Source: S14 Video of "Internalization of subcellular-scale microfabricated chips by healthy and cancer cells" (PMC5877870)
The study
The authors make micron-scale silicon-based test chips ("tags": two aluminium coil layers encapsulated in silicon oxide, about 1.5 µm thick, with lateral sizes 12 × 12, 9 × 15, 9 × 18 or 9 × 21 µm). They add them, without transfection reagent or surface functionalization, to cultured cancer cells and normal fibroblasts, at about one tag per five cells, and follow the tags and cells over several days.

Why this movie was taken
It is one of three recordings (S13 to S15) of healthy human skin fibroblasts (HS895.SK) after 5 days of incubation with tags. It is a single-panel, bright-field time-lapse with no fluorescent marker, taken on a Nikon scanning disk confocal microscope; cells were kept at 37 °C and 5% CO2. The file has 148 frames. The frame interval, total duration, scale and tag size in this movie are not stated, and no clock or scale bar is visible in the frames supplied.

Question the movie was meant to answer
After 5 days of culture with tags, where are the tags relative to the cells, and what do the cells and tags do over time?

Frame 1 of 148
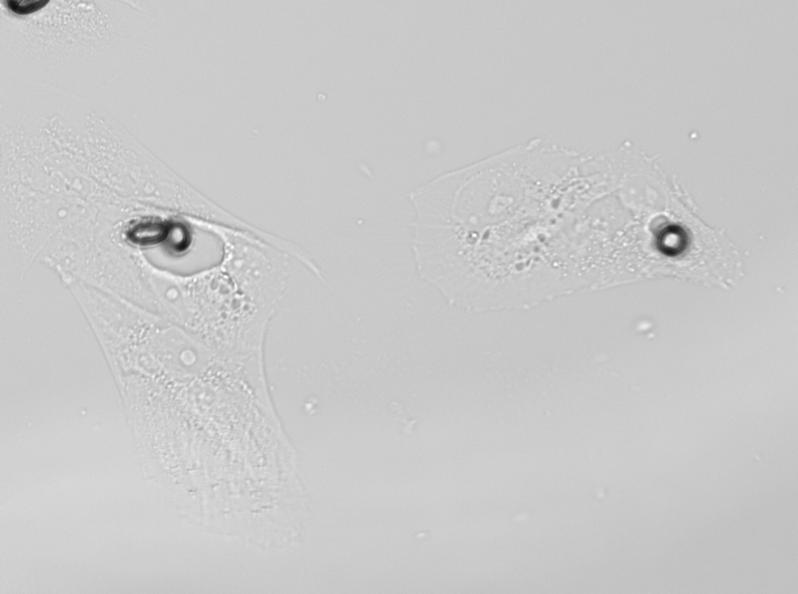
Human skin fibroblasts are adherent, migratory cells that pull themselves along with thin actin-rich lamellae and anchor through adhesions to the substrate. They are not professional phagocytes, but in other work fibroblasts engulf collagen and large beads by actin-driven wrapping of the membrane, then carry the cargo in membrane-bound compartments that can fuse with lysosomes. The experiment asks whether these cells hold on to rigid, indigestible chips nearly as wide as a nucleus, and whether they still behave normally.

After five days with tags, the cells are well spread, with thin margins, nuclei with distinct nucleoli, and granules and vesicles packed around the nuclei, so they look viable. The strongly refracting dark bodies are probably tags. Two lie together in the left-hand group, where at least two fibroblasts seem to overlap, and one sits toward the narrower end of the isolated cell, beside a small vesicle-like body. A fourth lies by a cell at the upper left edge. The pair borders a smooth-edged clear oval, which could be a large fluid-filled vacuole or a cell-free gap. All the tags are within or against cell outlines, but bright-field alone cannot separate engulfed tags from ones resting on the surface; whether they travel with the cells will help.

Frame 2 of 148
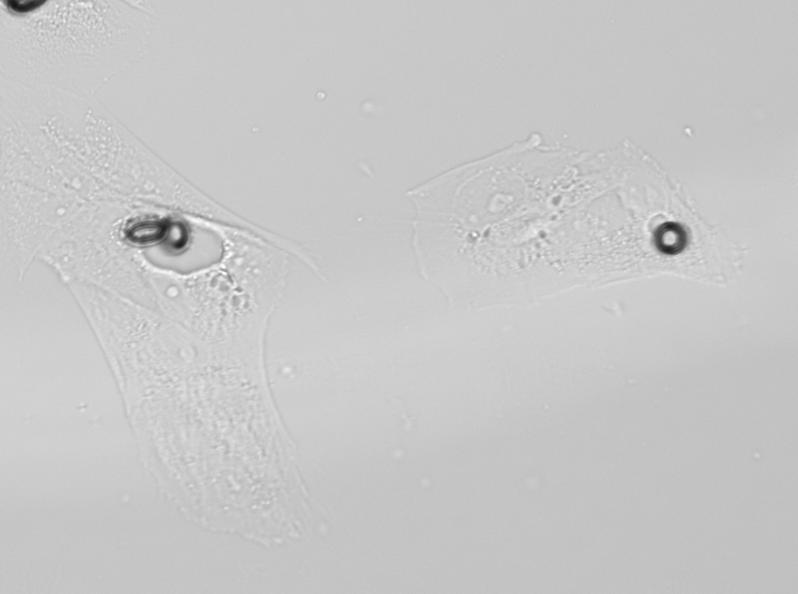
The fibroblasts hold their spread shape and keep their tags in place over this single interval. Their main anchored corners and concave edges, which probably reflect actomyosin tension between adhesions, barely shift, and a small rounded protrusion on the isolated cell's upper edge is only slightly more prominent. The focal plane seems to have changed, so the blurrier nucleoli and sharper lower margin of the left-hand group do not by themselves show nuclear change or lamellar advance. The fine parallel streaks now visible in the isolated cell could be ventral stress fibres with granules aligned along them.

The paired tags still border the same clear oval, and the single tag stays beside its vesicle-like body, while loose particles in the medium have moved or vanished. The tags are therefore not drifting freely, but engulfment, surface attachment and simple settling all remain possible until a cell moves.

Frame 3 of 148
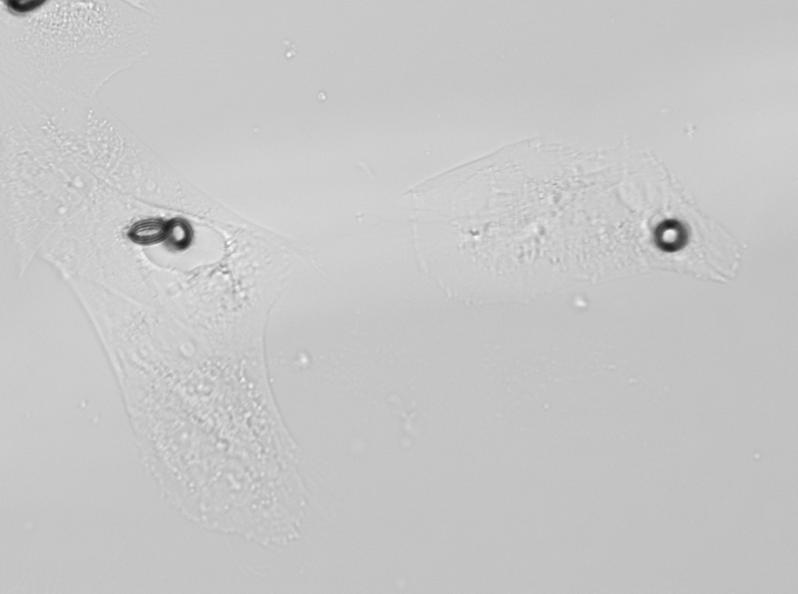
The fibroblasts remain spread and anchored, with no clear net migration over this interval. The concave sides of the left-hand group and the pointed corners of the isolated cell stay in place, as expected if adhesions are still balancing actomyosin tension. The small rounded protrusion on the isolated cell's upper edge is no longer visible. It may have been a bleb or ruffle that was withdrawn, but the focal plane has shifted again and could hide it. The same shift probably explains why granules stand out in the lower part of the left-hand group while the vesicles below the oval lose contrast, so neither shows organelle production or loss.

The paired tags keep their contact and their place at the oval, and the single tag stays near the isolated cell's narrow end. The oval keeps its outline and a smooth, granule-free interior resembling bare substrate, which slightly favours a cell-free gap, though a vacuole remains possible. With no cell displacement, tag retention still cannot distinguish uptake from surface attachment.

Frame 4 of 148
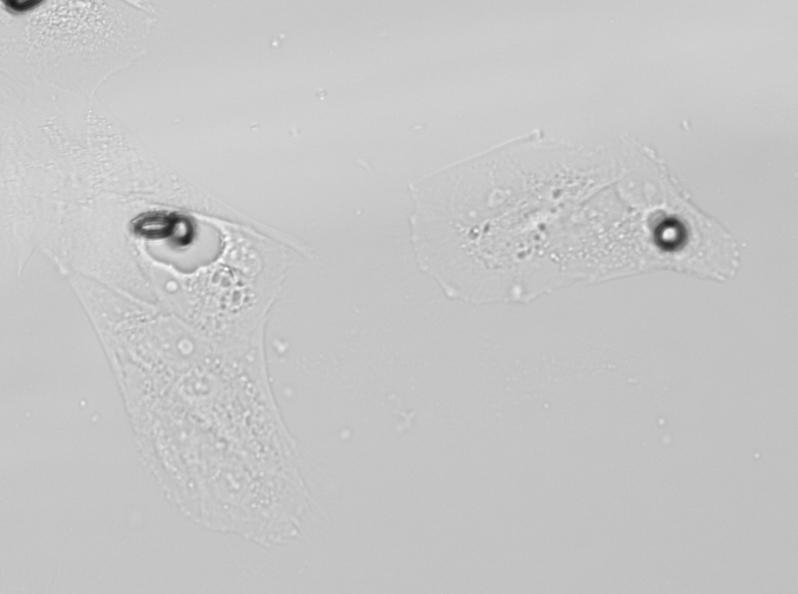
The left-hand fibroblasts may be making small local adjustments around the paired tags while their outer anchors hold. Both tags shift slightly along the oval toward its vesicle-cluster end, the elongated one farther, so the two overlap more, while the isolated cell's tag has scarcely moved, which argues against simple stage drift. Cortical tension or cytoskeletal transport could move them, but tilting plus the new focal plane could mimic so small a change.

The oval's lower rim now looks scalloped, with lobes extending into the granular cytoplasm. A cell edge pulled into arcs between adhesions would look like this, as would fused vacuoles, and sharper focus may have exposed an existing shape. The dark-centred vesicles beside it have likewise probably come into focus; they could be endolysosomes or lipid droplets.

The isolated cell's upper protrusion is visible again in its earlier place, so its disappearance in frame 3 was probably focal rather than withdrawal. Neither cell has migrated far enough to test uptake.

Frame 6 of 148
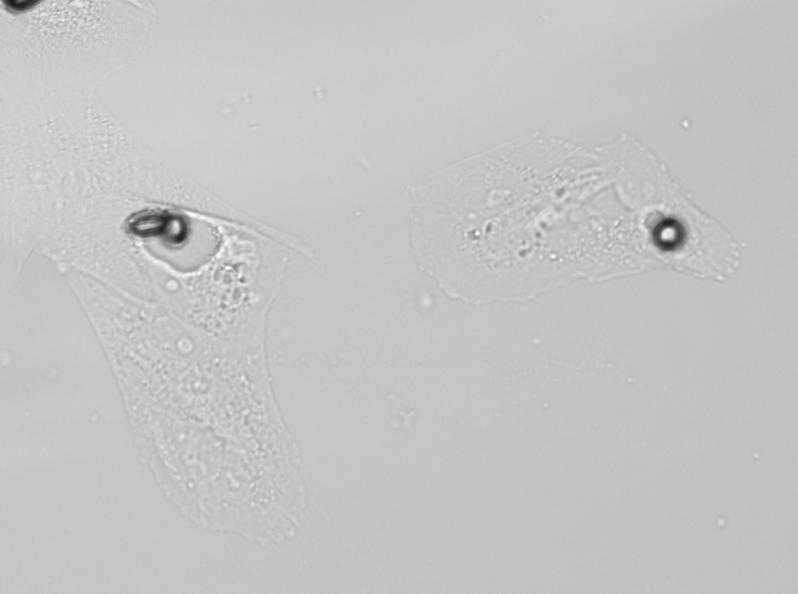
The fibroblast holding the pair is probably remodelling locally around its tags. Both tags move a few pixels together, away from the vesicle cluster, which brings them back close to where they lay before frame 4's shift, while round bodies below and the outer corners of the group scarcely move. A small back-and-forth like this suggests the tags are mechanically coupled to a yielding part of the cell, through its cortex, an adhesive surface contact or an engulfing membrane, although a brief tilt at frame 4 is not excluded. It does not choose between these kinds of contact. The oval's lobed lower rim becomes a smoother arc and draws in slightly, as expected if tension rounds either a cell-edge gap or a vacuole membrane.

The isolated cell may be adjusting its upper lamella: its taut edge and end knob fade, and a shallow beaded notch shows between two retained corners. Edge relaxation or local retraction would fit, though changing focus could contribute. Its tag and adjacent vesicle-like body remain together, almost stationary, and the cell has not migrated.

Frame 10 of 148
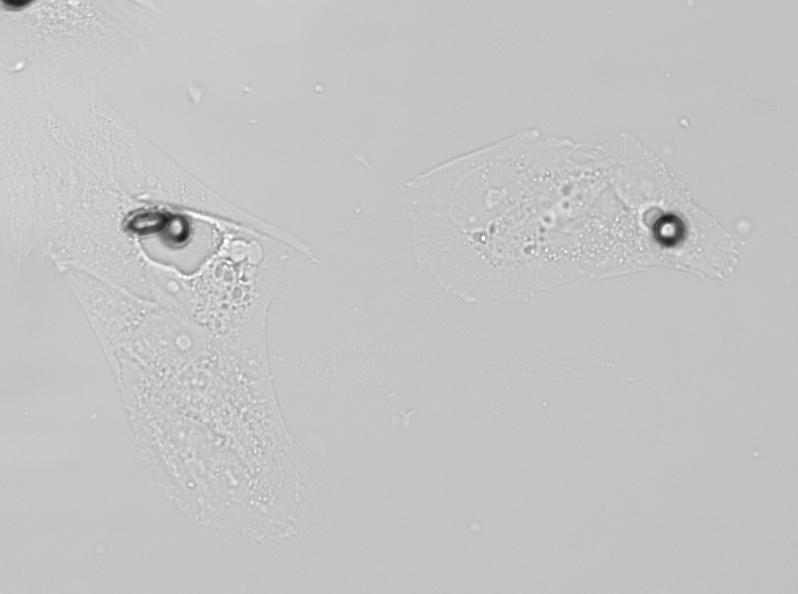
The fibroblast beside the tag pair seems to be reorganising its membrane between the oval and the dark-centred vesicles. An indistinct ridged patch there develops over successive frames into a smooth, pale, lobed body. Swelling or merging vacuoles, such as macropinosomes, would look like this, as would a folded ruffle or bleb on the upper surface; focus probably contributes to its sharper outline. The oval's lower rim changes from a smooth arc to an angular, slightly deeper contour. Its boundary is therefore pliable, but shifting tension on a cell-edge gap or a vacuole joining its neighbours could each explain this.

The tag pair stays at the rim, with shifts too small to show sustained transport, and the isolated cell's tag remains beside its vesicle-like body. That cell's straight upper edge and end knob are back in their former place, so the relaxation suggested in frame 6 was probably focal. No cell has migrated enough to test uptake.

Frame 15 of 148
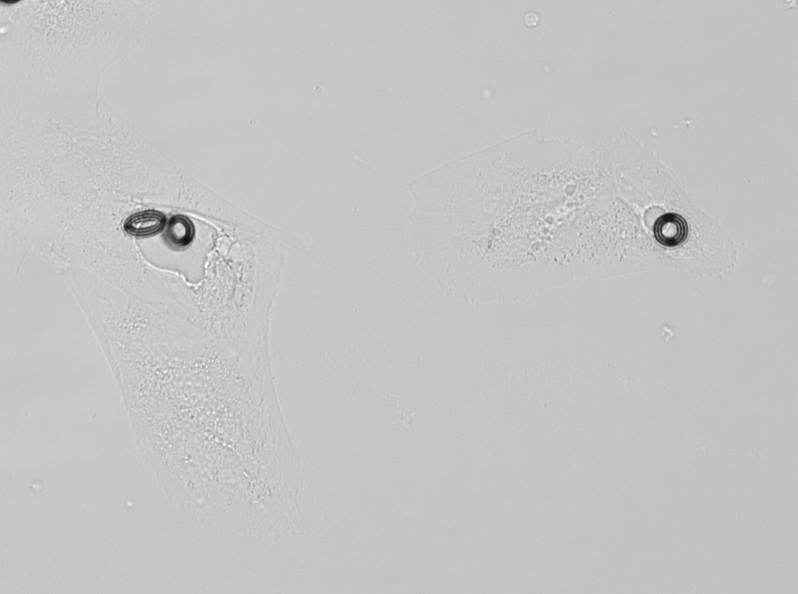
The fibroblast beside the tag pair is probably pulling back or reshaping its edge around the clear oval. The oval's lower rim extends step by step into a pointed, lobed corner toward the vesicle cluster and keeps that shape despite focus changes. A fluid-filled vacuole under tension would tend to round up, so this angular outline favours a cell-free gap bounded by unevenly anchored membrane, although vacuoles merging with the oval could also produce lobes. The smooth lobed body and dark-centred vesicles keep their outlines until the last step, when they lose definition as the focal plane shifts, so fusion or collapse cannot be inferred.

The dark bodies now show nested rings consistent with coil windings, strengthening their identification as tags. The paired tags overlap less clearly, so the greater overlap reported in frame 4 may have been blur. The isolated cell's tag and adjoining vesicle-like body sharpen together, suggesting similar heights, but this does not establish uptake. Neither cell has migrated appreciably.

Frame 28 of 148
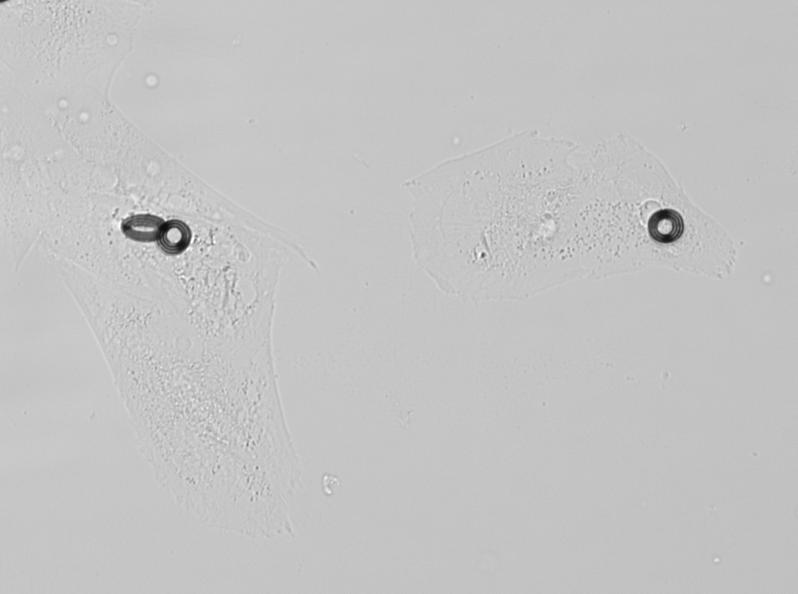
The fibroblast holding the pair probably loses a fluid-filled pocket, which collapses within about two intervals. The oval keeps its pointed outline through frame 19 and, with a paler rim, frame 20. At frame 21 its lower rim has drawn in toward the tags and granules cover the side next to the vesicle cluster; by frame 22 only a thin remnant is left, with granular cytoplasm in its place. Clear round bodies gather above the tags from about frame 19, then scatter and thin out after frame 22, as released vesicles, droplets or detached blebs would. A large vacuole or membrane-covered pocket that discharged or deflated would behave like this. So would a cell-free gap closed by rapid lamellar advance, since the rim does sweep briefly inward. The link to the round bodies is inferred from timing.

The paired tags overlap more and step slightly toward the former oval as it closes, while the isolated tag stays put, but they are not expelled, so their retention does not depend on that pocket. This supports firm coupling to the cell without proving engulfment. Both cell bodies stay spread and anchored, so the event looks local rather than lethal, and the isolated cell keeps its tag beside the vesicle-like body.

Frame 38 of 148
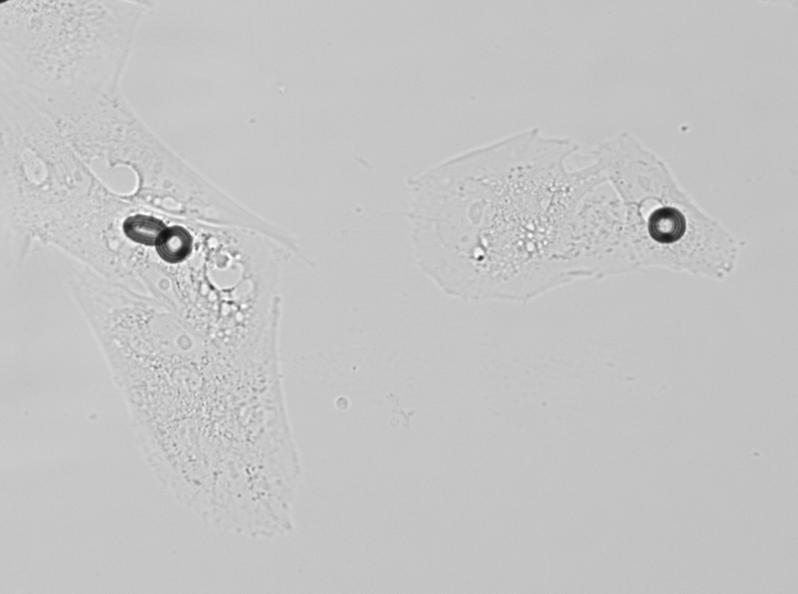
The fibroblast beside the tag pair is probably refilling and merging fluid-filled vacuoles. In the granular cytoplasm next to the pair, small clear compartments widen from about frame 33, become lobed, and by frame 38 include a large rounded one among bright vesicles. Above the pair, an elongated, pointed compartment along the cell border also rounds up, as a membrane under fluid pressure would. Macropinosomes or swollen endolysosomes fit, though the upper one could be a pocket between overlapping cells. Nucleoli emerge and coil rings blur, so changed focus exaggerates the contrast, and vesicles brightening in the isolated cell may be purely focal. That also makes frame 28's inferred discharge less certain.

The rounder tag of the pair creeps steadily toward the vacuolating cytoplasm while its partner mainly tilts and the isolated cell's tag stays put. Local cytoplasmic or cortical forces probably move it, supporting coupling without proving uptake. The cells remain spread and anchored, so nothing suggests death.

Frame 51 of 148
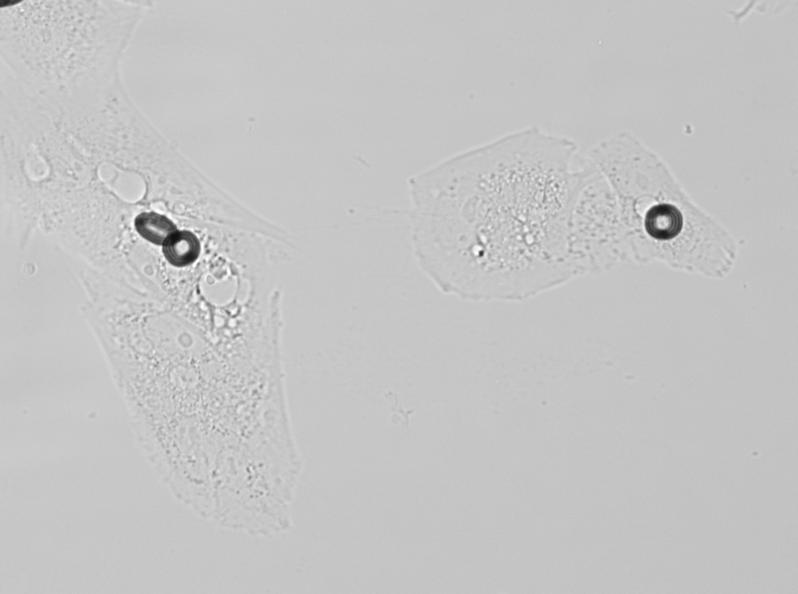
The tag-holding fibroblast is carrying its pair slowly through local cytoplasm or along its cortex while its body stays anchored. Both tags creep toward the vacuole-rich region, the elongated one moving farther, mostly after frame 42, and turning oblique. The isolated tag shifts slightly the opposite way, so stage drift cannot explain this. Cortical flow or cytoskeletal forces on an enclosing compartment would both fit; uptake remains unproven.

The large vacuole persists through focus changes and shifts away from the upper cell border without clear growth, while the small vesicles around it rearrange. Above the tags, the pointed compartment becomes two rounded lobes separated by a fine septum, so adjoining vacuoles now seem likelier than a pocket between cells.

The isolated cell's lower margin draws inward between its granular body and tag-bearing end, and a seam crosses the region. This "single cell" may be two touching fibroblasts, although a contracting bridge is also possible; the tag and its vesicle-like body stay together.

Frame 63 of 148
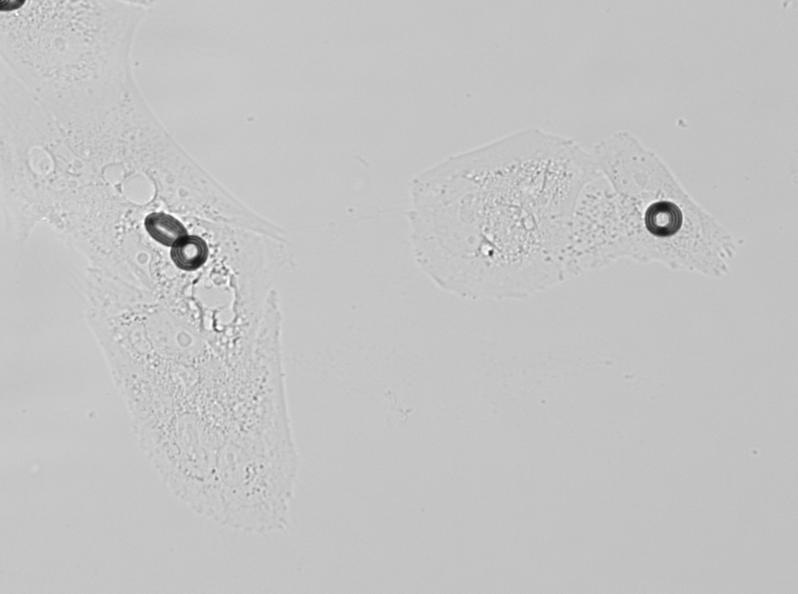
The tag-holding fibroblast is probably merging fluid-filled vacuoles while it carries its tags through the surrounding cytoplasm. Beside the large vacuole, a flanking compartment rounds up by frame 55 and presses against it. By frame 61 the boundary between them is gone, leaving one lobed clear space. Membrane fusion fits best, as between macropinosomes or swollen endolysosomes, but overlap at different heights could look similar.

The tag pair continues its slow creep and keeps its contact. The two vacuoles above it, now rounder and more distinct, shift about as far in the same direction, whereas the nucleolus below and the isolated tag scarcely move sideways. The large vacuole moves slightly the opposite way, toward the pair. Tags and upper vacuoles therefore probably share a local cytoplasmic or cortical flow, which makes internal tags more plausible without proving it.

In the right-hand group, the fading vesicle-like body and the newly sharp serrated tip probably reflect a lower focal plane.

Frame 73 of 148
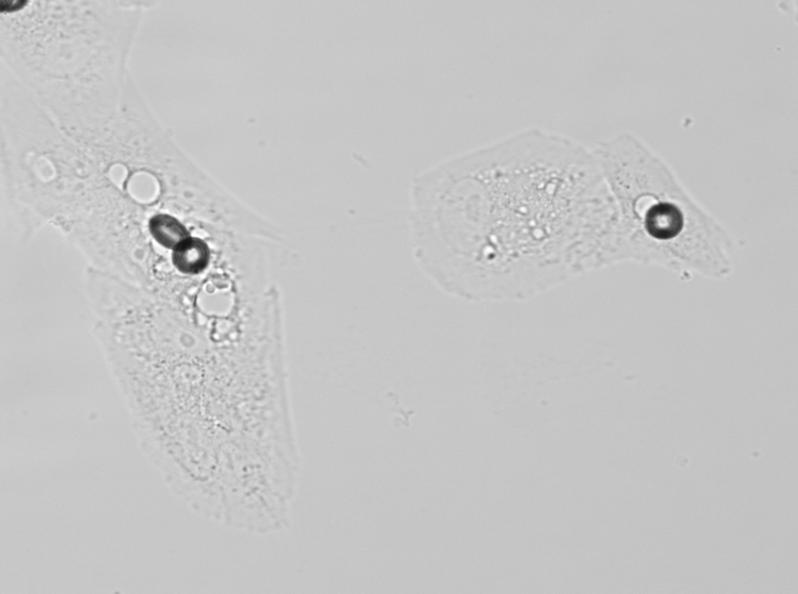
The vacuole-rich fibroblast is still reshaping its fluid-filled compartments, and the large vacuole rounds up rather than staying lobed. A boundary marks off its lower lobe by about frames 65–66. By frame 68 this lobe is a separate small compartment, while the main vacuole becomes nearly circular, as membrane tension around fluid would produce. Fission of the lobe could explain this, but so could two vacuoles that only overlapped, so frame 63's inferred fusion is less secure. Small vesicles cluster at the vacuole's upper rim, either docked, enclosed or lying above it.

The larger vacuole above the tags continues sideways, whereas the paired tags move little more than the nucleolus and nearby reference points. The pair's transport has probably slowed, so the shared flow proposed earlier no longer carries both equally.

In the right-hand group, the vesicle-like body reappears beside the tag as focus shifts, confirming that it was not lost. A continuous seam, with a nucleolus-like body on its tag-bearing side close to the tag, strengthens the case for two touching fibroblasts, each probably with its own nucleus.

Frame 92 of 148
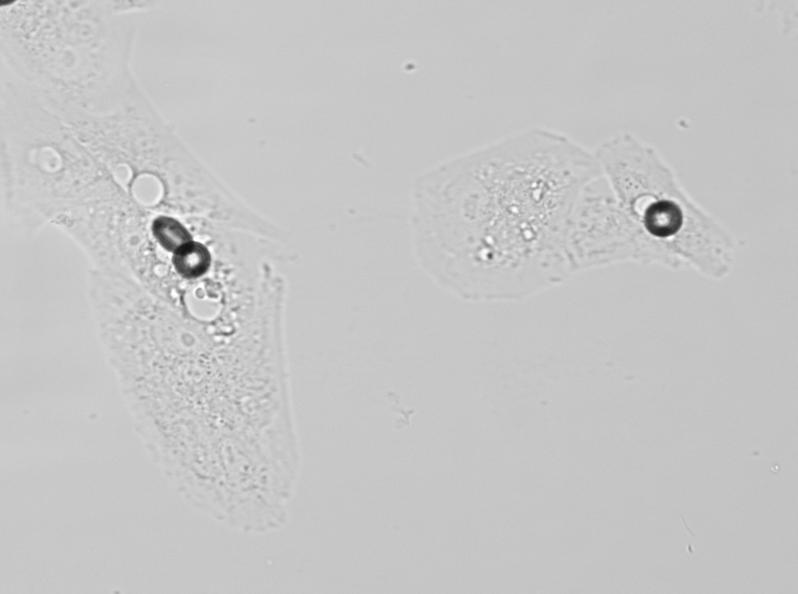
The vacuole-rich fibroblast keeps remodelling its fluid-filled compartments. The large vacuole slides sideways by nearly half its diameter, mostly by frame 83, while the nearby nucleolus stays put. The small lobe below it is a distinct ring until about frame 79, then shrinks into a cluster of granules. It may have fused back, lost fluid or left the focal plane.

The vesicles at the vacuole's upper rim travel with it and now look rounder, so they are probably attached or enclosed, as in an endolysosome with internal bodies, rather than merely overlying it.

The paired tags shift only a little and stay together as the vacuole slides past them, so they are not rigidly tethered to it. Above them, the smaller compartment tapers onto a fine line, probably a cell border, which reopens the possibility of a pocket between cells that frame 51 had made less likely.

In the right-hand group, a second boundary beside the seam suggests overlapping lamellae. Its tag and vesicle-like body remain together, and uptake is still unproven.

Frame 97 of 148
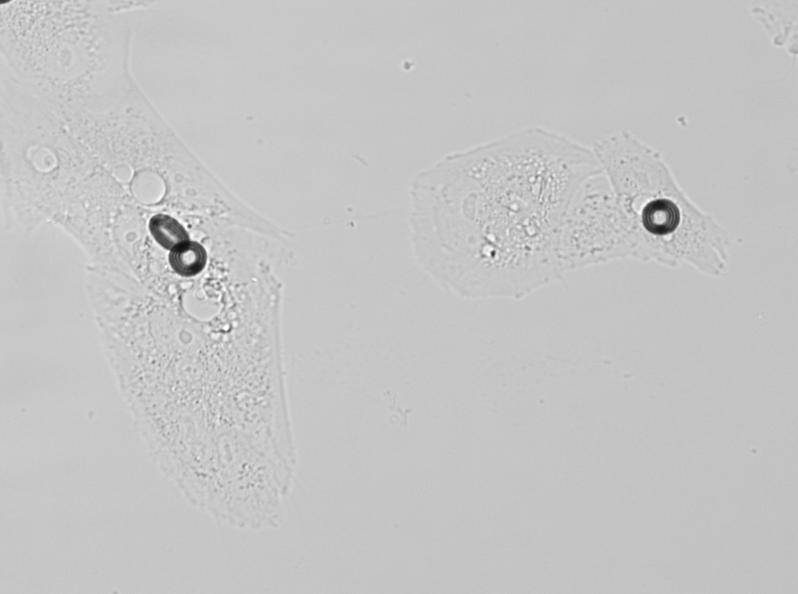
The vacuole-rich fibroblasts keep their compartments and tags with little change. The large vacuole stays beneath the pair, and the bodies at its upper rim stay with it, the small ringed one edging toward the surrounding granules. That persistence fits attachment or enclosure, but their blurred outlines are probably focal, so fusion or digestion cannot be inferred. A vacuole farther out in the upper cell drifts slightly away from the tags, while the pair barely moves relative to the isolated tag and nucleolus.

Sharper coil rings show that focus has changed. A faint oval around a nucleolus-like body beside the elongated tag is probably a nucleus, separate from the one below. The pair would then lie between two nuclei near a cell border, so which fibroblast holds it is uncertain.

At the upper right edge, a beaded margin becomes more extensive, probably a neighbouring cell's lamella advancing, with focus contributing. Uptake remains unproven.

